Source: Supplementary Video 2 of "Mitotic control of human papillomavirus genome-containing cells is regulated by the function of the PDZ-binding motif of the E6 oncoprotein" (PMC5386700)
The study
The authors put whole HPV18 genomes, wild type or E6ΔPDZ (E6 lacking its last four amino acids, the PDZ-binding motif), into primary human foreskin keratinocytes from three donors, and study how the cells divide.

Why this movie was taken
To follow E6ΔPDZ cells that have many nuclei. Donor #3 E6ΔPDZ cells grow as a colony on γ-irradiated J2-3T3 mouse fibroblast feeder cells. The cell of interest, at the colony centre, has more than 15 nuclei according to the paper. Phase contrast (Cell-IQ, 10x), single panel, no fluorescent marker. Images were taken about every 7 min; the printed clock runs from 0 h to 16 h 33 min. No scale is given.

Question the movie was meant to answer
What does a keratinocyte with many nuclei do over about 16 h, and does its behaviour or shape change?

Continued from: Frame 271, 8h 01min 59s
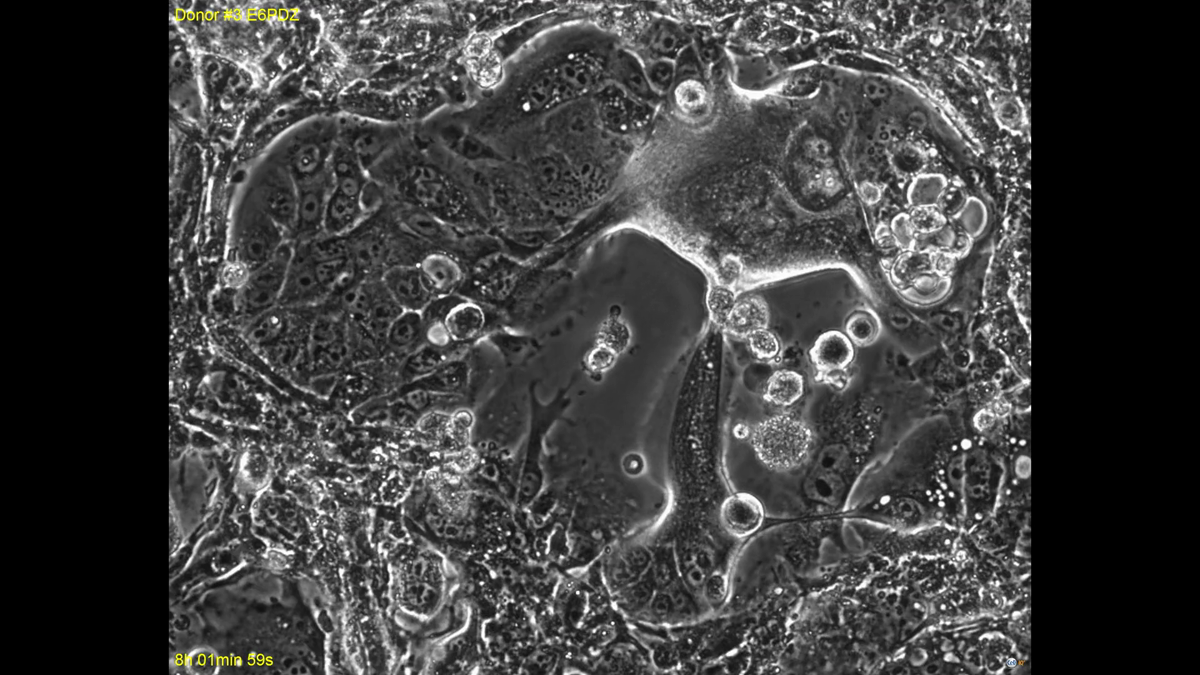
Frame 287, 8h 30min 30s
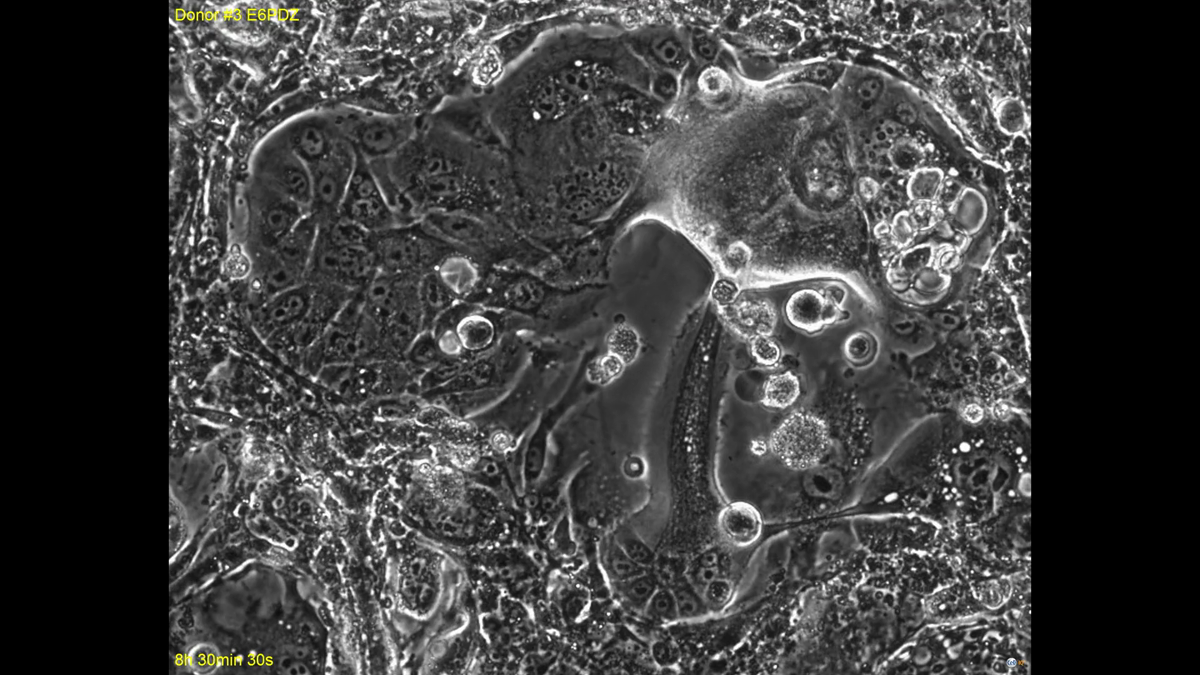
The giant cell is still in probable prometaphase, about 2 h 20 min after its nuclei disappeared: it stays contracted and thick, with no separating groups or re-formed nuclei, although its coarse mottling no longer shows chromosomes distinctly. In other cells, unattached kinetochores keep the spindle checkpoint on and delay anaphase; so many chromosomes, probably with many spindle poles, could make that delay long. Its lower margins keep their angular shape, so tension and anchorage still look nearly balanced, although its left arm shortens slightly.

Repair of the vacated ground continues. Keratinocytes left of the bay advance a smooth sheet that narrows it, tracking the shortening arm. The former tether now spreads along both sides: its left lamella reaches close to the tip, and from about 8 h 16 min a ragged fringe appears on its right while the bright edges fade. This strengthens the reading of a protruding interphase cell, not a furrow. Spheres still hide whether the tip is attached.

The large blebbed sphere rolls up toward the giant cell's margin, carrying its blebs around, which fits a loosely held dying cell.

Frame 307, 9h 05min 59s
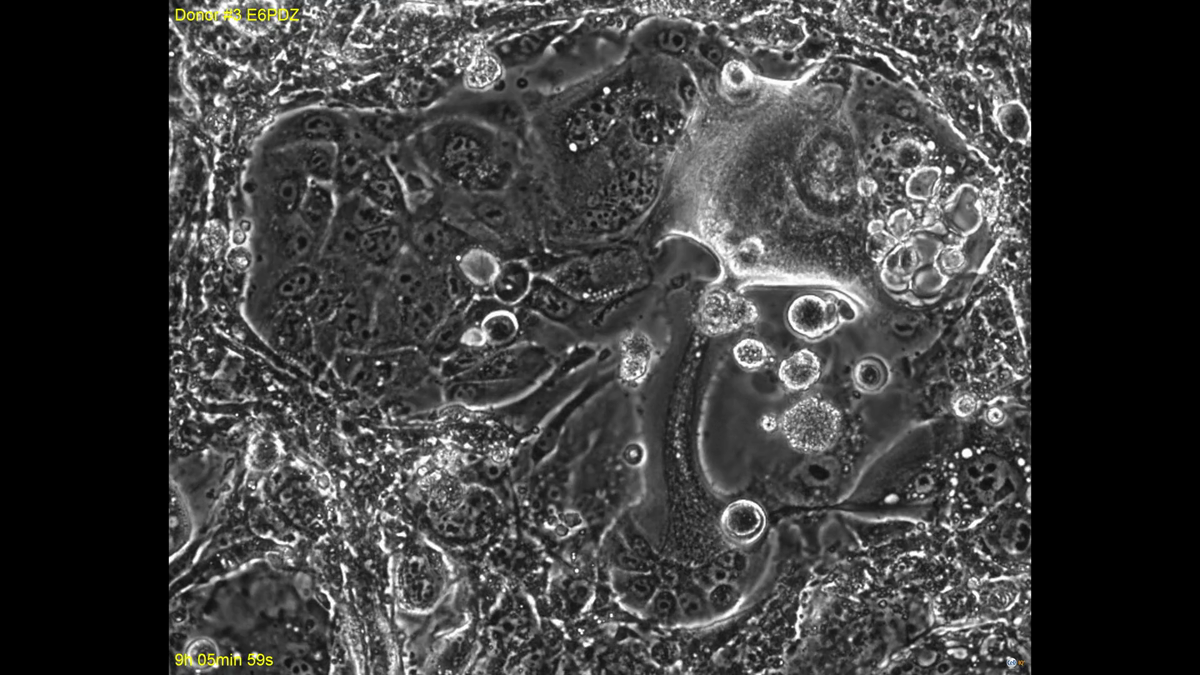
The giant cell shows no sign of completing its probable mitosis, now almost three hours after its nuclei disappeared. It remains thick and coarsely mottled, with no separating groups or clearly re-formed nuclei. The large oval body holding bright grains toward its right border has been there since the first frame, so it is not a re-forming nucleus; it is much larger than neighbouring nuclei and is probably an overlapped or engulfed cell.

Contraction continues on the left, where the giant cell's arm and flank withdraw steadily while the lower right margin barely moves. The upper-left keratinocytes follow. A cluster of dark nucleoli in one of them, already visible at 8 h 30 min, is now fully uncovered as the thick, bright margin leaves; this neighbour may itself be multinucleate.

Keratinocytes beside the left bay spread until only a small pocket remains under the giant cell. The former tether bends, and its tip comes to lie beside the giant cell's corner rather than pointing into it, further favouring a separate cell, although clumped debris still hides any contact.

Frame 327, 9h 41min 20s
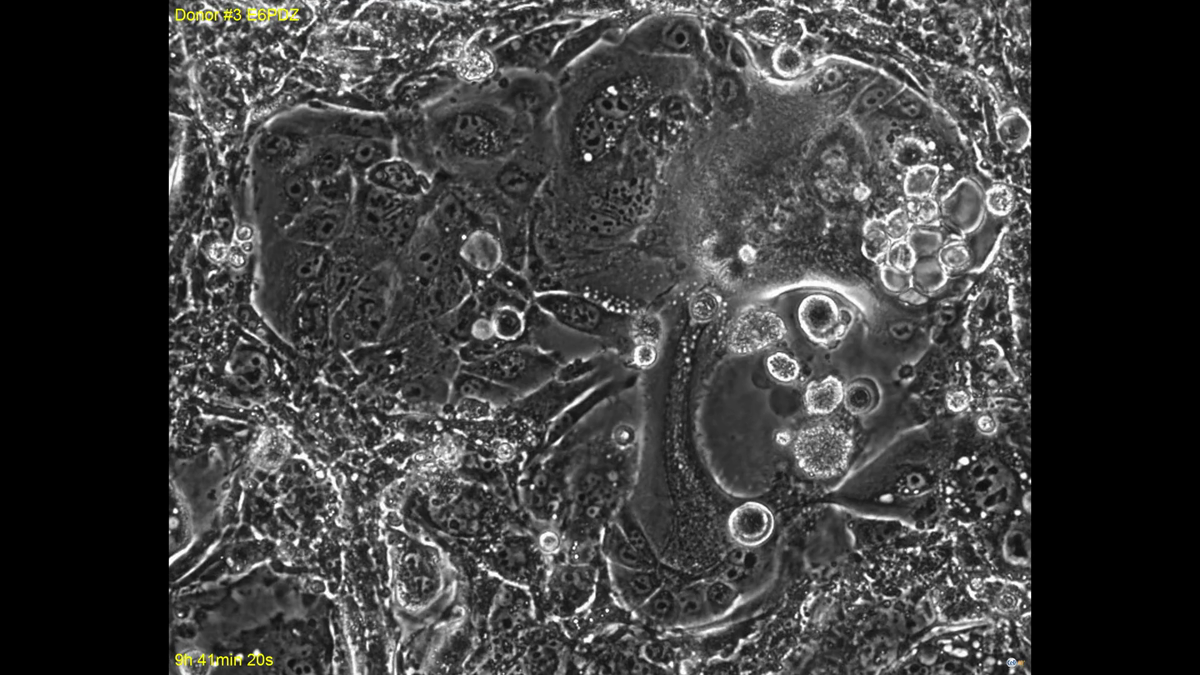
The giant cell reverses course: after about three hours of contraction it flattens and spreads again, so it is probably leaving mitosis. From about 9 h 20 min its steep, bright left flank and top margin fade, showing that the cell is thinning. The top bay becomes shallow, the left bay closes, and the lower left corner loses its taut angle. The lower right margin softens into an arch around the blebbed sphere as its flanks spread, and nearby rounded bodies shift away, probably pushed. In other cells, falling CDK1 activity relaxes the mitotic cortex and restores substrate adhesion, which would explain recovery on several sides within half an hour.

No furrow crosses the cell, and no separating chromosome groups are visible. Exit without division therefore fits, through checkpoint slippage or anaphase without cytokinesis. Coarse mottling persists centrally but no nuclei are clearly re-formed, so exit awaits confirmation. Two dark, round bodies beside the refractile sphere at the lower left corner hold no clear nucleoli and are more likely attached dying bodies or vacuoles than nuclei. The former tether stays separate in shape, its tip meeting the spreading margin.

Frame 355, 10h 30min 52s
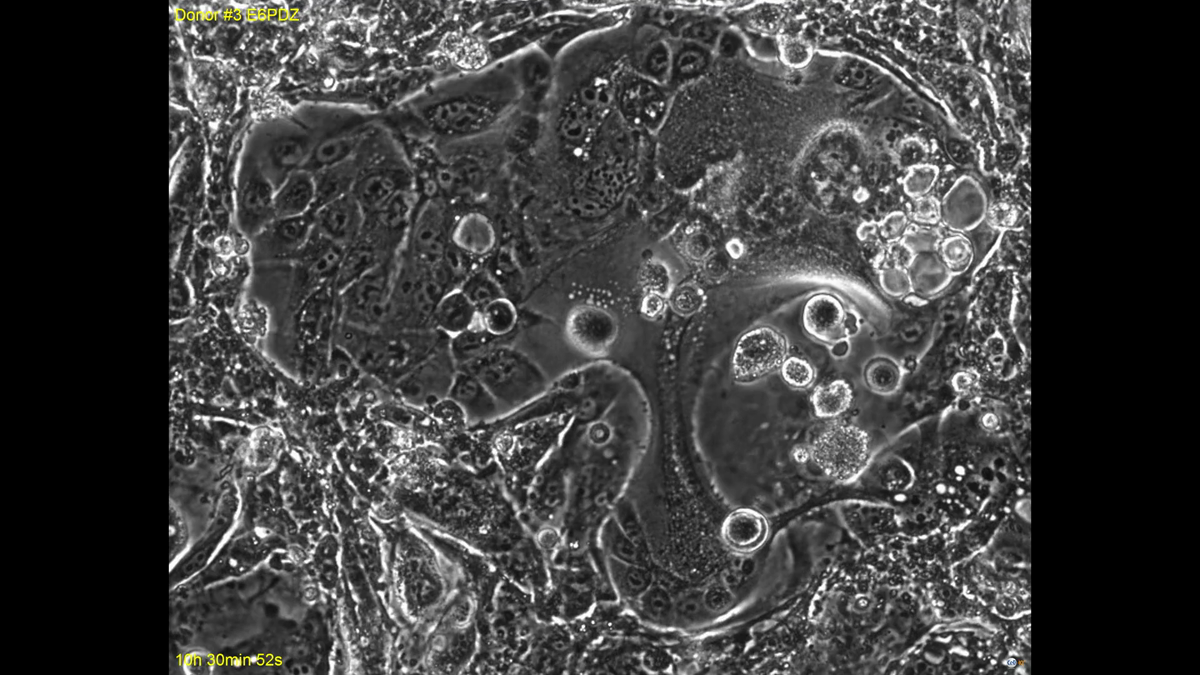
The giant cell stays flat, but return to interphase is not yet proven. Dark, lobed patches sharpen near its centre, perhaps nuclei re-forming around scattered chromosomes, yet no clear envelopes or nucleoli appear, and no furrow crosses the cell. Its left boundary becomes sharp and scalloped. A ragged, raised patch rises centrally from about 10 h 02 min, peaks by 10 h 23 min and is fading by 10 h 30 min; a transient dorsal ruffle or local cortical contraction could explain it, as could a small overlying cell.

The spindle-shaped keratinocyte beside the left bay rounds up between 10 h 02 min and 10 h 23 min, losing its visible nucleus. Without blebs, this probably marks mitotic entry and contrasts with the giant cell's partial rounding, though death or detachment remains possible.

Below it, the left-hand sheet now joins the former tether without a visible gap, while their ragged outer edge retracts into one smooth, concave arc, suggesting shared actomyosin tension.

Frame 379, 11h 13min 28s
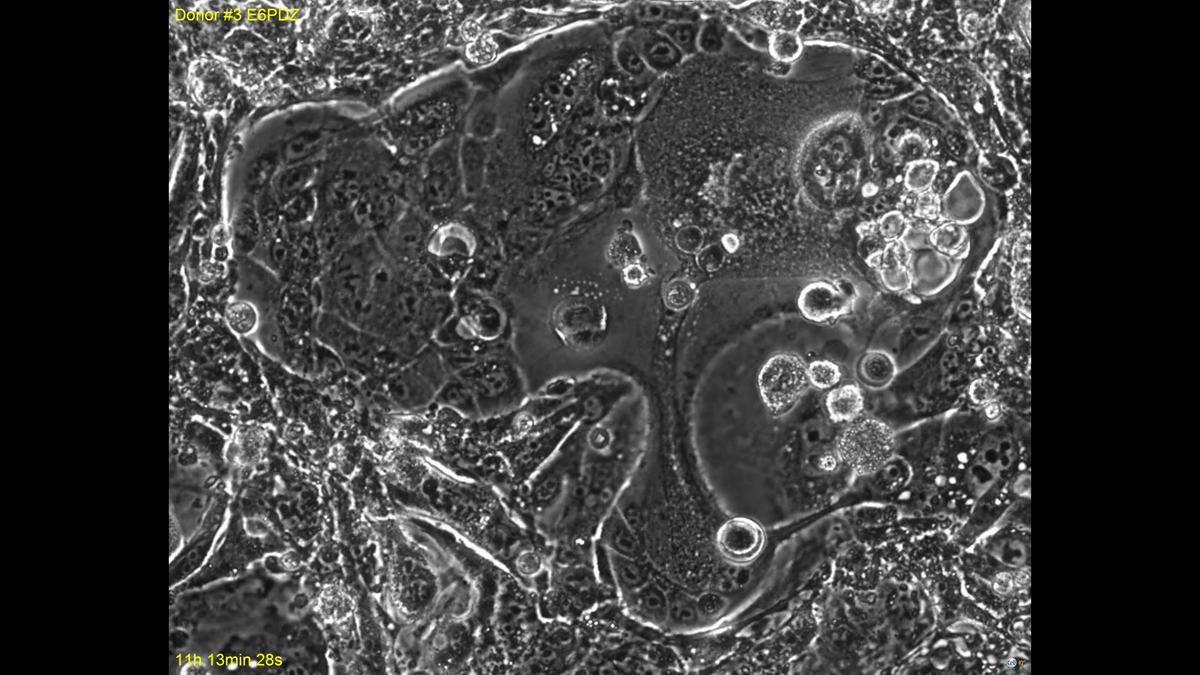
The giant cell finishes flattening, strengthening the case that it has left mitosis without dividing. The thick, bright ridge along its lower right margin fades steadily and is gone by 11 h 13 min, while smooth, thin cytoplasm covers the upper part of the bay beneath it; whether this lamella belongs to the giant cell or the former tether is unclear. Relaxing cortical tension and renewed adhesion would explain both. No furrow forms, and no nuclear envelopes or nucleoli are clear centrally, so nuclear re-formation remains unproven. The ragged central patch is almost gone by 10 h 45 min, then a smaller one rises again by 11 h, as a recurring surface fold or local contraction would. The oval body toward the right gains a crisp border around nucleus-like structures, favouring an overlying or engulfed cell.

Neighbours do complete mitosis. In the left-hand sheet, a small keratinocyte round since about 10 h 24 min shows dark bars, probably condensed chromosomes, by 10 h 38 min and is two cells by 10 h 52 min. Beside the former left bay, the larger rounded keratinocyte stays compact until 11 h 06 min, then abruptly becomes flatter and angular; chromosome separation or early cytokinesis is possible, but no daughters are resolved. The large sphere's blebs keep changing shape, suggesting a cell still actively dying.

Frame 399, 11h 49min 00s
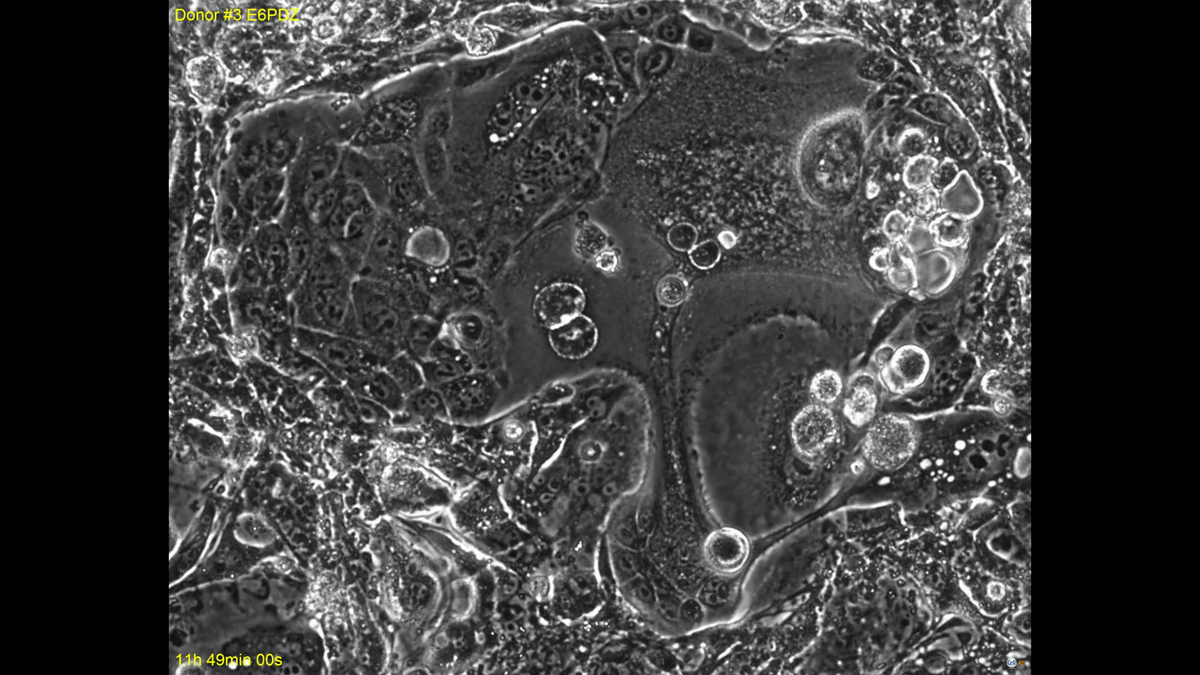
The keratinocyte beside the former left bay divides in two, confirming that its rounding was mitosis. A bright constriction crosses it by 11 h 20 min, two lobes bulge apart by 11 h 34 min, and by 11 h 49 min two similar, round daughters lie against each other. An actomyosin ring probably drove this furrow, although final abscission cannot be resolved. So at least one neighbour here can complete furrowing, whereas the giant cell flattened without any furrow.

The giant cell stays flat and edges outward along its upper-left border. Its ragged central patch breaks up into a broad field of coarse granules, perhaps organelles redistributing after mitosis, so a separate overlying cell looks less likely. Nuclear envelopes and nucleoli are still not clear.

Below it, the blebbed sphere is carried away into the group of rounded bodies, probably displaced by spreading cytoplasm. As the bodies shift, the lower right neighbour's granular central cytoplasm emerges behind its broad, steady front.

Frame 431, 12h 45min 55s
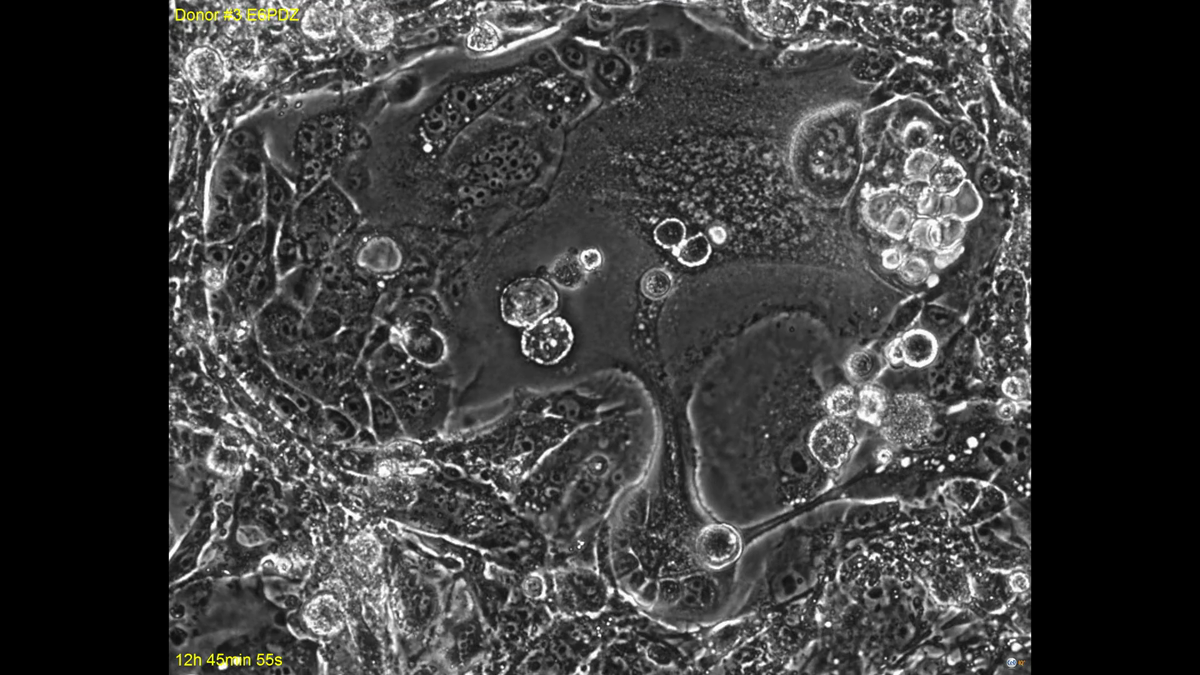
The giant cell, flat since its probable mitotic exit, now regains ground on its left. Its border with the upper-left keratinocytes moves steadily outward, and those cells shift with it while the cell's right side stays put. Near the feeder wall the keratinocytes crowd together and their borders rise into bright ridges, so they are probably compressed between the two. Active migration by the sheet could also contribute. Coarse granules still fill the giant cell's centre without clear nuclei or a furrow, so nuclear re-formation remains unproven more than three hours after flattening began.

The adjacent neighbour shows many round, dark nucleoli packed into pale nuclear lobes divided by a dark seam, with a smaller nucleus beside them. It is therefore in interphase and probably multinucleate, with a few large, nucleolus-rich nuclei, although many small nuclei pressed together cannot be excluded.

The two new daughters move slightly apart but stay rounded and turn grainy with beaded rims; slow respreading or early death are both possible. Among the lower right spheres, the granular one loses its bright rim, probably because its membrane has ruptured.

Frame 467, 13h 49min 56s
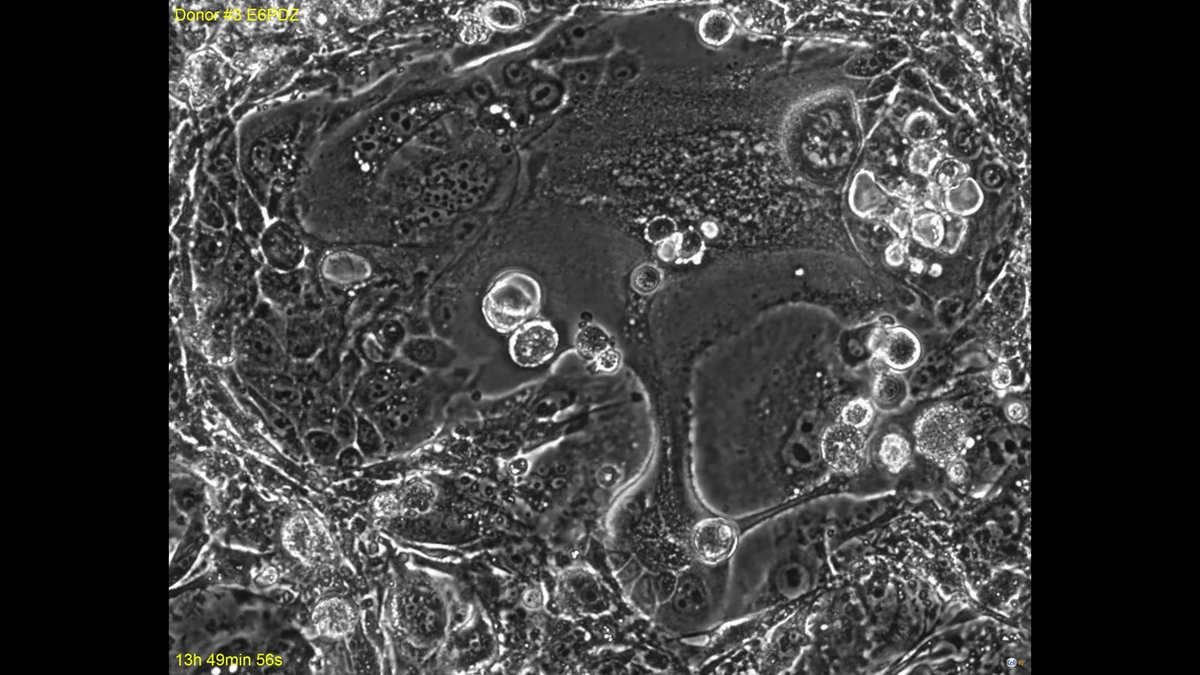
The giant cell keeps regaining ground without dividing or showing clear new nuclei. Its upper-left border moves steadily outward, and the multinucleate neighbour shifts with it, nuclei still intact. That neighbour's smooth leading margin rounds forward over the crowded keratinocytes, so active spreading probably adds to the giant cell's push. The granules of the giant cell line up in streaks, perhaps along cytoskeletal bundles as the cytoplasm stretches.

Two keratinocytes in the left-hand sheet divide. In one, a bright cleft separates two lobes by 13 h 07 min, and at least one lobe then flattens to show a nucleus by 13 h 49 min. Near the feeder wall, another rounds by 13 h 00 min, holds a dark bar like a metaphase plate by 13 h 14 min, and by 13 h 21 min is two cells that soon flatten: about 20 minutes in all, against more than three hours for the giant cell's contraction. In contrast, the earlier daughters remain rounded about two hours after furrowing, and the upper one swells with a smooth bright crescent. Early death now fits them better than slow respreading.

In the right flank, tightly packed bodies lose partitions by 12 h 53 min and become fewer and larger, as coalescing vacuoles or blebs would; partial rupture is also possible.

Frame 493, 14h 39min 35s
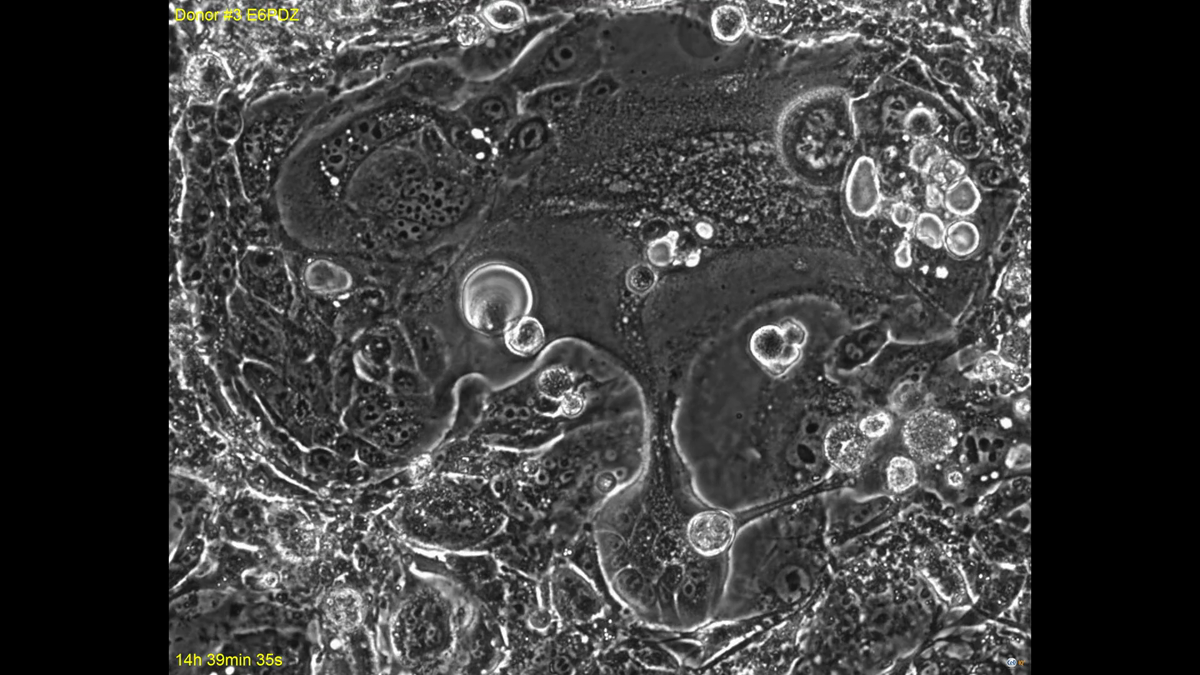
The giant cell stays flat and undivided, and its border keeps moving outward beside the multinucleate neighbour, whose nuclei and rounded front shift with it further into the crowded keratinocytes. Its granules form longer streaks on that side, as stretched cytoplasm would. More than five hours after flattening began, no furrow or clear nuclei appear; small or fragmented nuclei could be hidden among the granules.

Of the earlier daughters, the upper one swells into a smooth, clear sphere while the other shrinks. This strengthens the case for early death, probably with failed volume control in the swollen one.

Near the lower right neighbour's nucleus, a rounded cell slips off the flank, quickest around 14h 11min, and then drifts over the neighbour's lamella, its blebs rearranging. It uncovers a small, attached keratinocyte with an intact nucleus. The lamella's front meanwhile narrows the former tether's waist, and the tether's base rounds out against the feeders. On the opposite side, the margin draws back and leaves a clump of dying cells outside it.

